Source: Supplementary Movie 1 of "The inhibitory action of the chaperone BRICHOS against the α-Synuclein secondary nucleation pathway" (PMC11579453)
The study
The authors use NMR, aggregation kinetics, binding measurements and single-molecule microscopy to ask how the BRICHOS domain of lung surfactant protein proSP-C acts on α-synuclein aggregation. Purified proteins only; there are no cells.

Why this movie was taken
To watch single BRICHOS molecules in the presence of fibrils. α-Synuclein fibrils (average length about 1 µm) were immobilised on glass, blocked with albumin, and given BRICHOS Var II (a monomeric double mutant, K114I/R139Q) labelled with Atto647. Imaging is by TIRF. Single panel. The colours are not explained; probably magenta is the camera signal and the red-yellow-white dots are computed single-molecule positions. Whether fibrils are shown directly is not stated. BRICHOS concentration (1-100 nM in the experiments) and the time between movie frames are not given; camera frames were 10-35 ms. The scale bar is unlabelled; the stated tracking radius (270 nm, 3 pixels) implies about 90 nm per camera pixel.

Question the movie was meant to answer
Where do labelled BRICHOS molecules appear, and how do they behave over time, if fibrils are present?

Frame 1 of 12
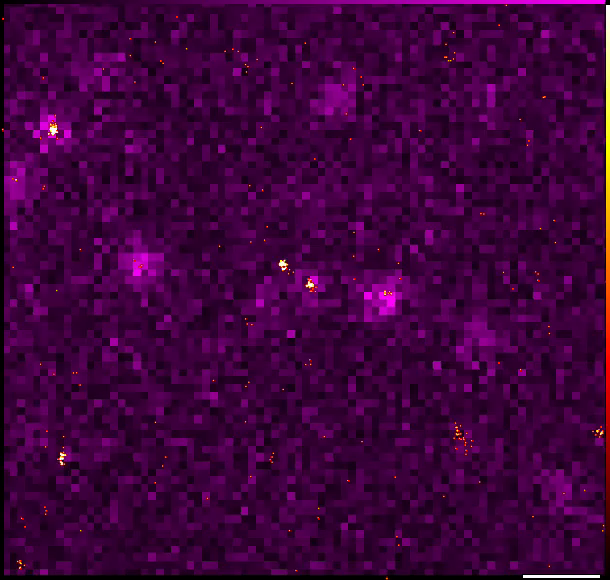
This is a reconstituted system: α-synuclein monomers stacked into amyloid fibrils, fixed to albumin-blocked glass, with the chaperone domain BRICHOS free in solution. In seeded aggregation generally, fibrils grow by adding monomer at their ends, while their sides can catalyse new nuclei. A chaperone can slow either process by occupying the relevant site, so where BRICHOS lands and how long it stays matter. Var II is monomeric, so one spot could be one molecule, though the frame cannot prove it.

A free protein this small would diffuse more than a micrometre during one exposure and smear into background, so the few compact Atto647 spots are probably BRICHOS held near the glass; the fainter, broader patches may be briefly held or slightly out of focus. The computed positions pile up within roughly 100-200 nm at a handful of sites, with one looser, elongated group and many isolated positions. One dense cluster has almost no camera signal beneath it, while some bright spots carry few positions, so the dots probably pool many camera frames. That would mean BRICHOS is revisiting, or staying for long periods at, a few sites. No fibril outline is visible, so these could be fibril ends, side sites or sticky patches of glass.

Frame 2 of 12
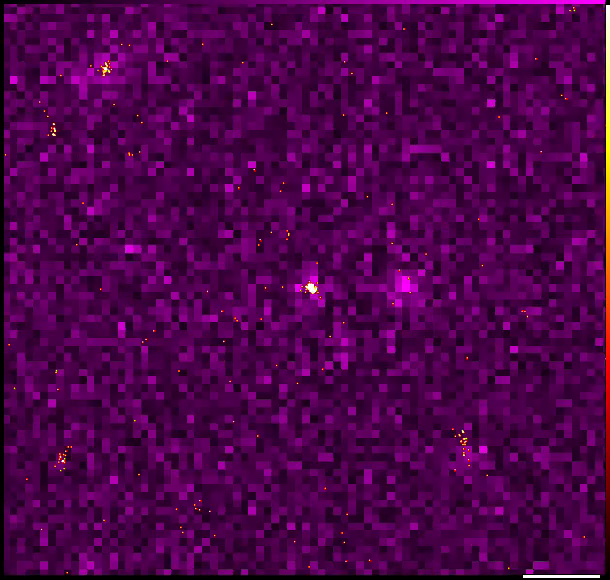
BRICHOS is exchanging at some sites while continuing to occupy others. The tight site near the centre gained positions and still has Atto647 signal over it, whereas its neighbour, about 0.4 µm away, lost its dense cluster entirely. Either BRICHOS dissociated there or its dye bleached, and one loss cannot separate the two. A new cluster appeared near the upper left, where frame 1 already showed a faint glow, so a molecule was probably near or lightly held there before it was localised often. Three other sites recur in place, two of them with fewer or looser positions, while the isolated positions have all changed, as expected for brief encounters or false detections.

No isolated position from frame 1 survives, so the dots pool a limited time window, and the sites that recur were occupied in two separate windows. The elongated group again stretches over roughly 0.5 µm in a similar direction, while the central cluster in the same window stays compact, so drift does not stretch it. Several binding points along a fibril would give this, and so would a BRICHOS molecule sliding along one; no fibril is visible to confirm either.

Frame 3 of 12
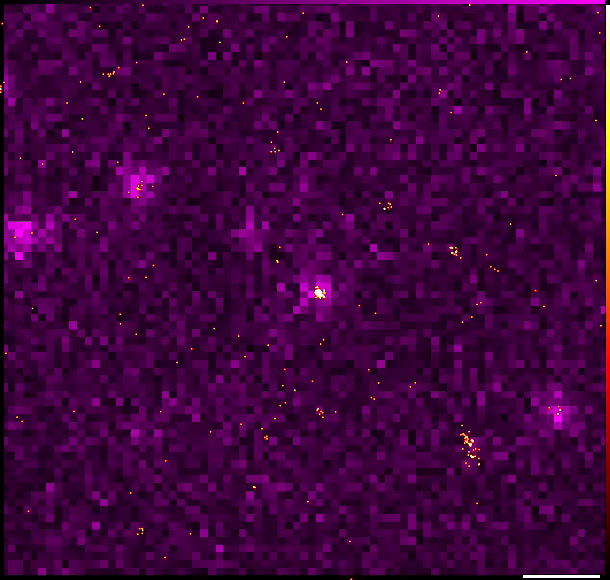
BRICHOS keeps turning over at most sites, while two sites stay occupied for a third frame. No isolated position is carried over from frame 2, so this is fresh occupancy. The central site remains tight and carries stronger Atto647 signal than before, so it is either one long-lived bound molecule or a site refilled repeatedly; a bleaching-resistant aggregate would look similar. The elongated group gained positions and again spans about 0.5 µm in the same direction, though there is little signal beneath it at this instant. A molecule fixed at one point would not give that shape. Short visits to several points along one fibril would, as would a molecule sliding back and forth along it, and the pooled positions do not show the order in which they were visited.

The upper-left molecule has probably left or bleached: its cluster has thinned to a few positions with no signal, after a glow there in both earlier frames. Two other clusters along the left side are gone. Elsewhere, new Atto647 spots carry few positions, as expected for short contacts. The persisting clusters all moved roughly 100 nm the same way, so this is stage drift rather than BRICHOS sliding.

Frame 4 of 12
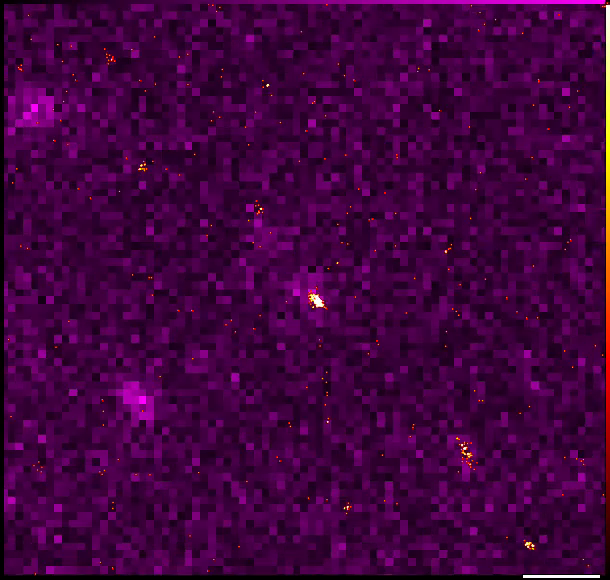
BRICHOS still favours the same two sites while its other contacts turn over. The central site has accumulated more positions, now spread over about 0.25 µm. Its Atto647 signal has dropped by about a third from the previous frame but remains well above background, so there is no dark gap: either a molecule stays there, or the site is refilled faster than these images sample it. The elongated group keeps its length and direction for a fourth frame, with only faint signal beneath it. As the four frames share essentially none of their isolated positions, BRICHOS must have been present along this stretch in four separate windows, which suits a linear object such as a fibril that itself stays put. Molecules landing at several points along it and molecules sliding along it would leave the same trace; no fibril is visible to prove it.

The bright spots on the left and at lower right have vanished, by release or bleaching, and two new ones carry hardly any positions, so they are probably short contacts. A new tight cluster at the lower right has no signal at this instant. The pooled window extends beyond this one image, so that molecule may have been held there earlier or later than the moment shown.

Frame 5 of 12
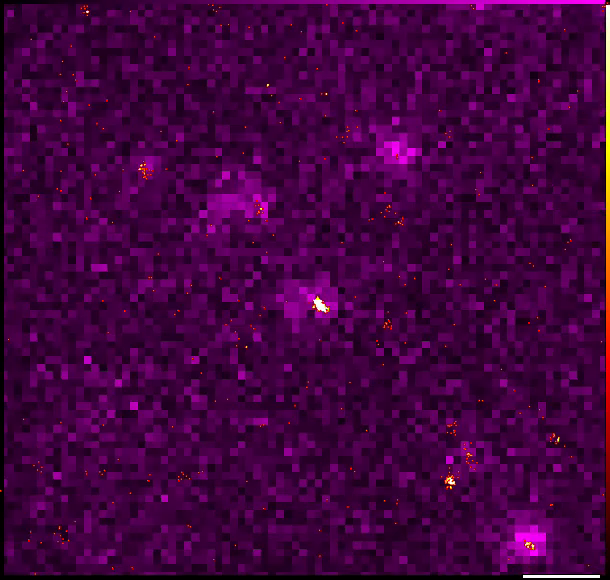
BRICHOS is caught on the far lower-right site: the tight cluster that lacked signal in the previous frame now has a bright Atto647 spot over it. Its positions are the same as before, with none added, and about 40% of all isolated positions recur exactly, so the two pooled windows overlap. One visit lying in the shared period explains both frames, and no return of a second molecule is needed.

The central site stays the most heavily occupied, with a dense cluster and a modestly stronger glow. The elongated group, by contrast, has lost about half of its positions despite that overlap, while a new compact cluster appears about 0.4 µm away. BRICHOS therefore visited that fibril-like stretch much less in this window, although the fibril itself need not have changed. The new cluster could be a molecule held on another part of the same fibril, on a neighbouring one, or on the glass.

Both earlier left-side spots have vanished. A new spot at upper right carries few positions, and a broad glow above and to the left of the centre has a loose scatter over part of it; both are probably short or loosely held contacts.

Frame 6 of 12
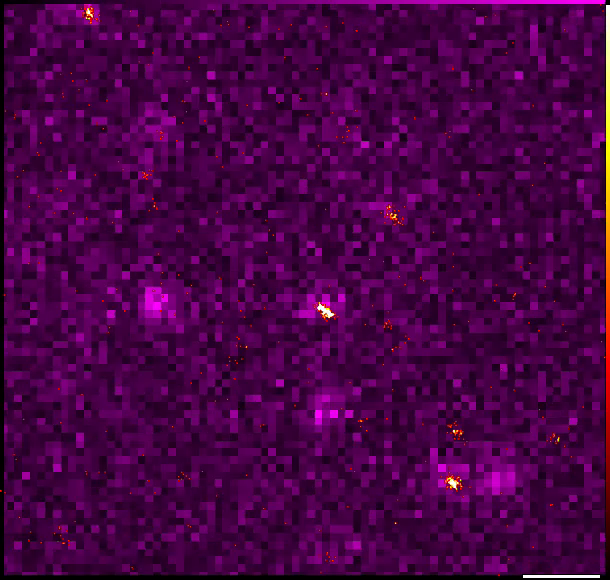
BRICHOS occupies a few sites heavily while letting go of others. At lower right, the cluster 0.4 µm from the fibril-like stretch gained positions, as did a second focus about 0.6 µm away, while the stretch itself has almost emptied. Repeated binding at favoured points along one fibril would give two such foci, but so would two separate fibrils or sticky spots. Groups right of centre and at the upper-left edge also gained positions, probably from new visits.

The central site stays the busiest under a modest glow. Its cluster stretches over about 0.25 µm along the same diagonal on which it has shifted by roughly 0.1 µm, so drift during the pooled window probably accounts for much of its length.

The bright far lower-right BRICHOS vanished with its whole cluster, by release or bleaching, so that visit was finite and is now outside the window. Three new spots carry few positions. About half of the isolated positions recur exactly from the previous frame, so successive maps again share part of their time, and only gains and losses are fresh evidence of binding or release.

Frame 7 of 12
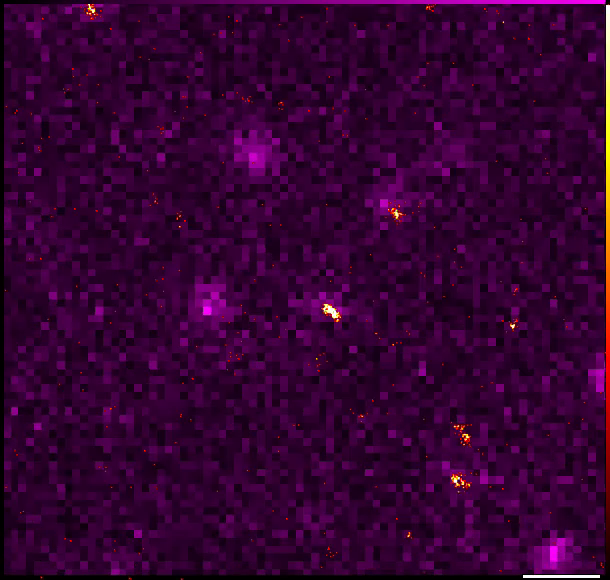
BRICHOS splits more clearly into two behaviours: fleeting contacts scattered over the surface, and sustained occupancy at a few preferred sites. The three bright Atto647 spots of the previous frame have gone without leaving dense clusters, so those molecules were probably short-lived visitors. Four new spots, also with few positions, took their place. One lies about 0.6 µm from a lost spot, but the gap between frames is too long to call it the same molecule moving.

At the preferred sites, the central cluster stays densest and still stretches diagonally over about 0.25 µm. The whole map was re-registered by about 60 nm between these frames; allowing for that, the site kept drifting along this same diagonal, so drift explains most of its length and no second binding point is needed there. The upper of the two paired lower-right foci gained positions, while the lower one held its number, with only faint signal near them. Right of centre, by contrast, Atto647 signal sits over a dense cluster, so a molecule is probably held there now. A small new cluster has also formed at far right, an early sign of another contact point.

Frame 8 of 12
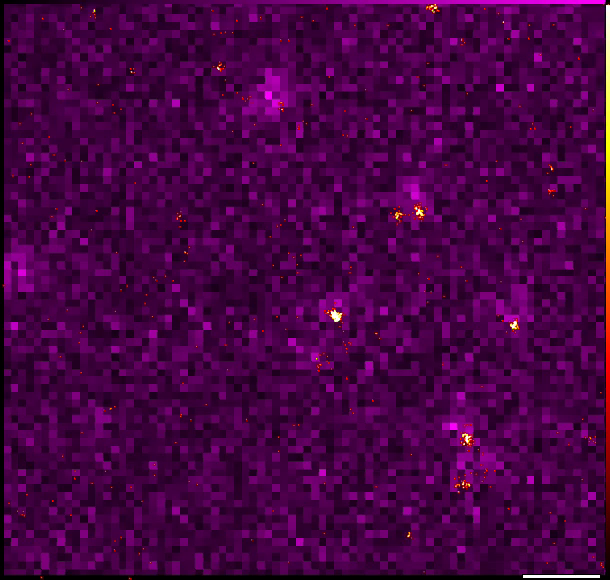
BRICHOS has opened a second busy contact point beside an existing one. Right of centre, a dense new cluster lies about 0.25 µm from one that remains, where only a few positions were scattered before, and Atto647 signal sits over it now. A second molecule binding nearby, perhaps on the same fibril, would explain this; so would one molecule rebinding or shifting along the fibril, or an adjacent sticky patch.

At the central site, the cluster shortened and moved by about 60 nm. The lower-right foci moved 50-75 nm the same way, so this is drift, and it does not show BRICHOS choosing between neighbouring points there. The far-right site gained positions, the upper of the paired lower-right foci kept its number and now has clear signal over it, and the lower focus and the upper-left edge lost positions. About half of the isolated positions are carried over from the previous frame, so the unchanged sites say less about continued binding than the new cluster does.

All four bright visitors have gone, and two others appeared. Glows sit about 0.1 µm to one side of their clusters, probably from misregistration, so a missing signal directly beneath a cluster is weak evidence that the site is dark.

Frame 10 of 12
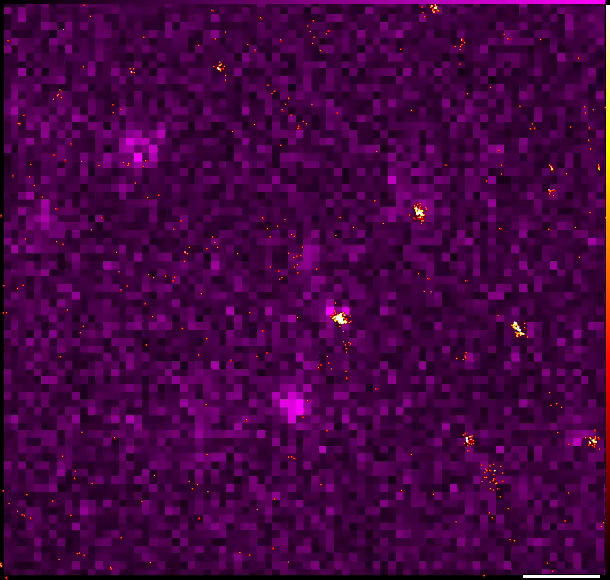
BRICHOS has given up two compact contact points and come back to the elongated stretch. Right of centre, one of the two neighbouring clusters is gone and the other remains, so the pair did not share one fate. This fits separate binding events at nearby points, each ended by release or bleaching, but not a stable, fully occupied fibril segment. At lower right, the lower compact focus has vanished, and both losses were nearly complete by frame 9.

About 0.4 µm from that lost focus, sparse positions have become a loose group spread over roughly 0.4 µm. Measured from the central site, it lies within about 0.1 µm of the elongated group of the first frames and runs in nearly the same direction, so BRICHOS is probably on the same fibril-like track again. Scattered short visits would give this, as would a molecule sliding along it.

The central site stays densest. It and the far-right cluster, now with two lobes about 0.1 µm apart, each shifted about 60 nm in the same direction, so drift may produce the lobes. At the far-right edge, a few positions have become a cluster, suggesting new binding. Both earlier bright visitors have gone and two others appeared.

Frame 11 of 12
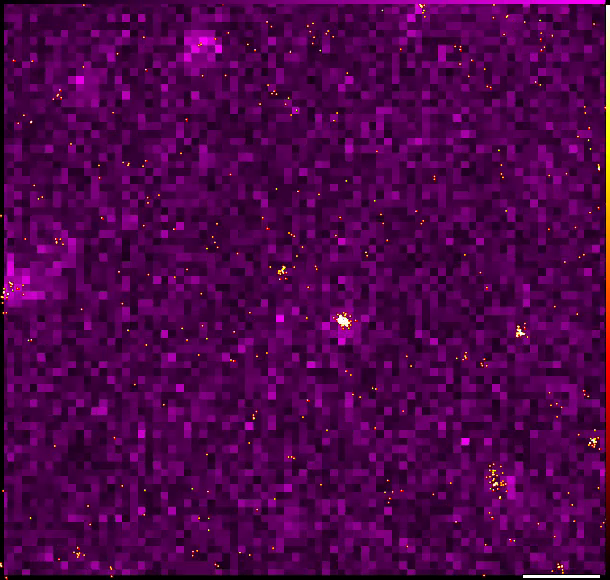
BRICHOS is spending more time along the loose lower-right stretch while several compact contacts end. Right of centre, the second of the paired clusters has gone one frame after its neighbour, and the upper lower-right focus has vanished too, by release or bleaching. The loose group about 0.4-0.5 µm from that lost focus has nearly doubled its positions, again spread along roughly 0.4 µm in the same direction. About half of the isolated positions are shared with the previous frame, so its growth, rather than its persistence, shows fresh contacts. Short visits along a fibril and a molecule sliding along it would both fit, though no fibril is visible to confirm it.

BRICHOS stays most concentrated at the central site, which is rounder than in frames 6 and 7. The far-right site has also merged from two lobes into one, and both shifted 30-60 nm in a similar direction, so drift within the pooled window probably made the earlier elongations. A compact new cluster has formed about 0.9 µm up and to the left of the centre, where positions were sparse, so BRICHOS probably made a new contact there.

At the left edge, a new broad Atto647 glow carries scattered positions. It looks too wide for one in-focus molecule; a BRICHOS cluster or defocused particle is likelier. Both bright visitors have gone, and another appeared near the top.

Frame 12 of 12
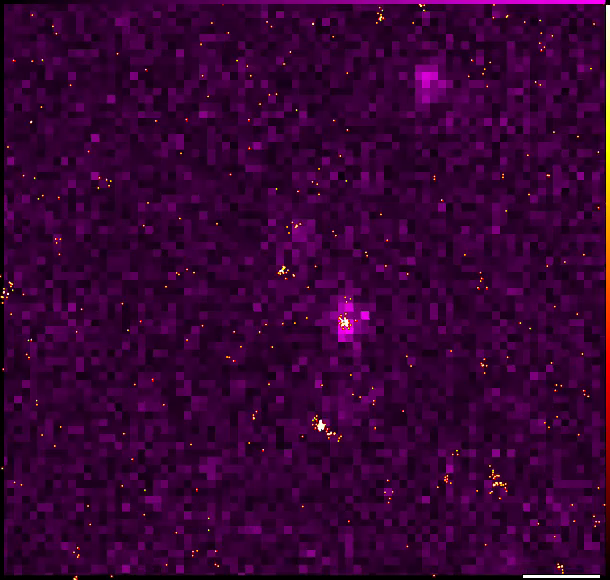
BRICHOS has occupied a new contact point while keeping its busiest one to the end. Below the central site, about 1.3 µm away, a dense cluster has formed where there were only a few positions, with a sparse tail running about 0.3 µm to one side. One molecule held there, or rapid rebinding, would explain the core; the tail may be neighbouring points on the same fibril, or a molecule that moved along it. There is little Atto647 signal at this instant, but the pooled window is longer than one image, so the visit may fall before or after it.

The central site now carries its strongest Atto647 signal of the movie, so BRICHOS is probably bound at this instant. The far-right site has lost its cluster, by release or bleaching, while the loose lower-right group persists with fewer positions and the contact up and to the left of the centre remains, both partly carried over from the previous frame. The left-edge glow has gone although positions remain there, which suits a passing or defocused particle better than a lodged BRICHOS cluster.

Overall, the movie shows a few recurrent sites among many brief contacts, one of them a linear stretch, but it cannot show whether they are fibril ends or sides, or whether BRICHOS slides between points on that stretch.

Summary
Fibrils generally grow at their ends and can nucleate new aggregates on their sides. A monomeric proSP-C BRICHOS mutant (T187R) binds Aβ42 fibrils and mainly blocks nucleation on their surface [PMC8028046], so where BRICHOS sits on α-synuclein matters. No frame time is given, so times are frame numbers. BRICHOS kept one central site occupied throughout, with Atto647 signal above background in every camera image, strongest in frame 12. Other sites lasted less long: its dense neighbour was lost by frame 2, the paired lower-right foci filled around frames 5-8 and were gone by frames 9-11, the far-right site lasted from frame 7 to 11, and a new site formed below centre in frame 12. Most bright visitors were gone by the next frame and left no dense cluster.

The central site moved about 0.6 µm overall, mostly drift. Allowing for that, the loose lower-right group of frames 10-12 lies on the elongated stretch of frames 1-4, so BRICHOS probably returned there after a quiet period in frames 6-9.

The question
The movie answers this partly. Labelled BRICHOS appears at a few recurrent places about 0.1-0.4 µm across, among many isolated contacts. The first four frames share essentially no isolated positions, so the central site and the stretch were occupied in four separate windows. From frame 4 most neighbouring frames share a third to three quarters of their isolated positions, and frame 9 repeats the camera image of frame 8, so persistence there is weaker evidence than gains and losses.

The authors describe this movie as showing BRICHOS diffusing in one dimension along fibrils. The linear stretch, with its steady direction, is what that would leave. Pooled positions do not show the order of steps, however, so sliding and separate landings along a fibril look alike here. No fibril outline or fibril-free surface is shown, release, bleaching and blinking look alike, and dwell times cannot be read without frame intervals.

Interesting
1. The elongated stretch kept nearly the same direction and a length of roughly 0.4-0.5 µm before and after its quiet period, while the central cluster in the same early windows stayed more compact, so drift does not explain it. BRICHOS sliding along a fibril, or several weak binding points, would. Confidence is moderate that it is one linear site, low that sliding rather than rebinding makes it. Test: track single molecules frame by frame, with fiducial beads and fibrils in a second colour; sliding predicts steps along the axis within one unbroken trace.

2. The central site far outlasted the others and stayed compact once drift is allowed for. It could be a fibril end, a structural defect, a BRICHOS aggregate or sticky glass. On Aβ fibrils, work using Brichos as an inhibitor found secondary nucleation sites to be rare [PMC12923811], so a rare site is plausible but unproven here. Test: map it onto fibril images, wash out labelled BRICHOS, then see whether unlabelled BRICHOS competes, with fibril-free albumin-coated glass as control.

3. Brief bright visitors and recurrent sites may be two binding classes, such as weak surface contact and a tighter site. Confidence is low, since bleaching shortens apparent visits. Test: measure dwell times at several laser powers and BRICHOS concentrations, with and without fibrils; a fibril-dependent slow class would support the idea.

